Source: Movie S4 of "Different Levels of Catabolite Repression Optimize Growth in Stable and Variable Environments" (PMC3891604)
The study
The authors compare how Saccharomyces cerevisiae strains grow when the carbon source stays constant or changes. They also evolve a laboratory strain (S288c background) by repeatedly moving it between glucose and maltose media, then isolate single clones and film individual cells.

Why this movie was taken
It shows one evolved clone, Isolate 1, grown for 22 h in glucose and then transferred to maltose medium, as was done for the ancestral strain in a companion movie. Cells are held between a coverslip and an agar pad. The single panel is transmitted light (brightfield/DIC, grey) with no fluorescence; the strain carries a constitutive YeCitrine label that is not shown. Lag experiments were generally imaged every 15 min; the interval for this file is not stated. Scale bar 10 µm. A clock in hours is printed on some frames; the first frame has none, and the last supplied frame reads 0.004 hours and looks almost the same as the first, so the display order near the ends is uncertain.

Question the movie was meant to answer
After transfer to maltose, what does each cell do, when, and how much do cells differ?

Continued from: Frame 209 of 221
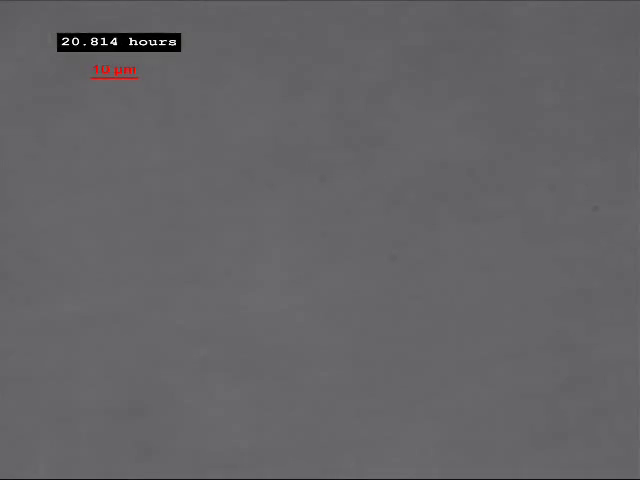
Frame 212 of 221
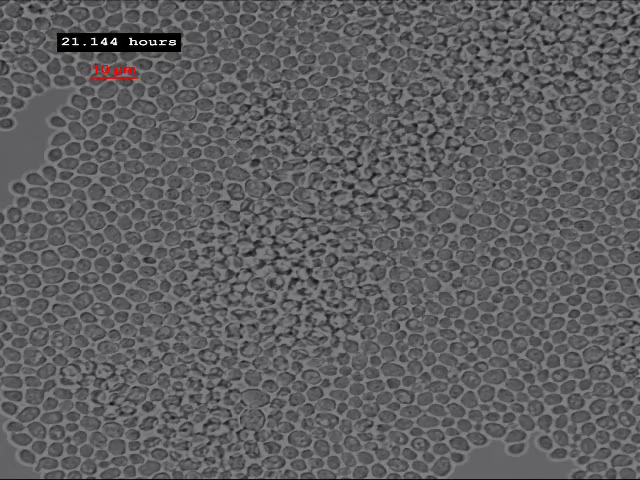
The yeast kept growing while they were out of sight: the sheet has closed the roughly 3 µm gap to the upper-left colony, passing the test set earlier. Cells now pack continuously across that junction for nearly 20 µm from the top edge, and only a bay remains open at the left margin. Intact outlines return throughout the single layer, which confirms a loss of focus and rules out mass lysis.

Closure over the hour since 20.15 h argues against an early growth arrest, but with no usable views in between, a modest slowing from crowding or falling maltose could have gone unseen. Small rounded cells or buds still line the open margins, consistent with continued division there.

The stacked interiors persist as a broad diagonal band, so inner cells have probably kept yielding into depth as well as pushing outward. With colonies now joined on most sides, less free margin remains, and further division should increasingly thicken the pile.

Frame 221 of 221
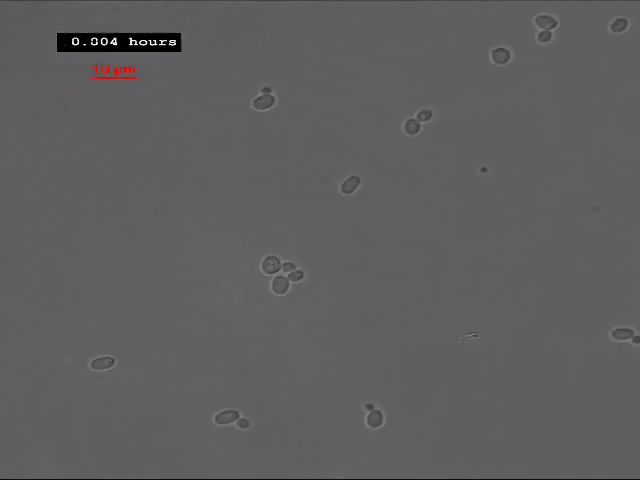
The yeast complete their takeover of the visible surface: by 21.47 h the left bay and the notch at the lower margin have filled with packed cells. The left bay was about 10 µm wide, yet cells deeper in the sheet moved only about 0.5–2.5 µm in those 20 minutes, so it was probably filled by cells near its rims converging from several sides, with some arriving from beyond the view. The stacked band persists, and maltose shortage still has not visibly stopped growth. At 21.80 h focus is lost again, so the outcome is unreadable.

The sparse cells at 0.004 h are the founders shown again, not survivors. Seen beside their fates, most budded founders rebudded by 4.6 h, against only one of the four unbudded ones. Bud state is still no reliable guide: the central unbudded cell budded by about 4 h, whereas the budded lower-middle mother, whose bud was among the smallest, waited about 13 h. In other work bud state explains under 4% of lag variation and leftover Mal protein little, while respiratory capacity matters strongly (PMC6211830), so hidden metabolic differences probably dominate here too. Even this evolved clone escapes non-uniformly, but every founder I followed escapes. In the ancestor's companion movie, nearly all stay arrested for 22 h and a single clump restarts, after about 15 h.

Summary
Growth on maltose needs a permease to import it, a maltase to split it and a MAL activator to induce both. After 22 h in repressing glucose, cells probably start with little of this machinery, and induction reinforces itself. This clone's cells restart one by one. In the early cluster a bud enlarges within the first hour or so, and a new bud appears by 2.65 h. Five more lineages bud between about 3.0 and 4.6 h, the upper-left mother by 6.25 h, and three unbudded founders at about 8.2, 8.5 and 9.5 h. The lower-middle pair is last: its bud resumes growth from about 9.5 h, and the mother buds again at 12.8 h. Once restarted, early and late colonies double in area in roughly 2.4–3.1 h, so probably each induces fully and passes its proteins to daughters. Colonies merge from about 13.5 h, and their inner cells pile into a second layer. The sheet nearly fills the view by 21.5 h, with no visible sugar limitation. Focus is lost from 20.48 h to about 21 h and again at 21.80 h.

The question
Each cell pauses, then resumes budding and keeps dividing. New buds first appear between about 2.6 and 12.8 h, with more than half the founders rebudding by 4.6 h; cells differ much more in lag than in later growth. The movie answers this clearly for the timing of growth and only partly for its cause. Frames 1, 30, 58, 89, 116, 133 and 137 show the staggered restarts; 116 and 165 show similar later growth. The ancestor's companion movie gives the contrast: nearly all its cells stay arrested for 22 h, and one clump restarts after about 15 h, so evolution raised recovery and shortened the lag. Limits are the dozen founders, uncertain bud parentage, a clock that may not start at transfer, and no MAL or respiration reporter here. In other work, leftover Mal protein explains little of the lag variation, while respiratory proteins rise about 4 h before escape (PMC6211830).

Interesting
First, growth and Start are separate steps out of lag. The lower-middle bud grows about 75% from 9.5 h, three hours before its mother rebuds, and that daughter then buds herself only at 14.5 h, on reaching about 8 µm². The upper-left daughter also stays small before budding. I am sure of the order and fairly confident of size control; a Whi5 reporter and a septin marker would test it.

Second, a large clearing, probably a fused vacuole, forms in at least six founder mothers or single cells and fades about 0.3–1.7 h before each buds: by 3.3–4.0 h in the top, right-edge and lower-left mothers, by 5.6 h in the upper-left mother and after 8.2 h in the founder beside the top colony. The left-hand founder shows little of this. Most of the ancestor's arrested cells keep bright clearings throughout. Loss of the clearing may thus be an early sign of escape; Vph1-GFP with a Cox6 or Mal11 reporter would test it.

Third, colony interiors pile up while rims keep budding. Inner cells first look tilted at 7.9 h. Pressure from dividing cells probably drives them into depth; stacking is well supported by the focus shift in frame 196, pressure is inferred. Confocal stacks on agar of different stiffness, with a viability dye, would test both the mechanics and survival.

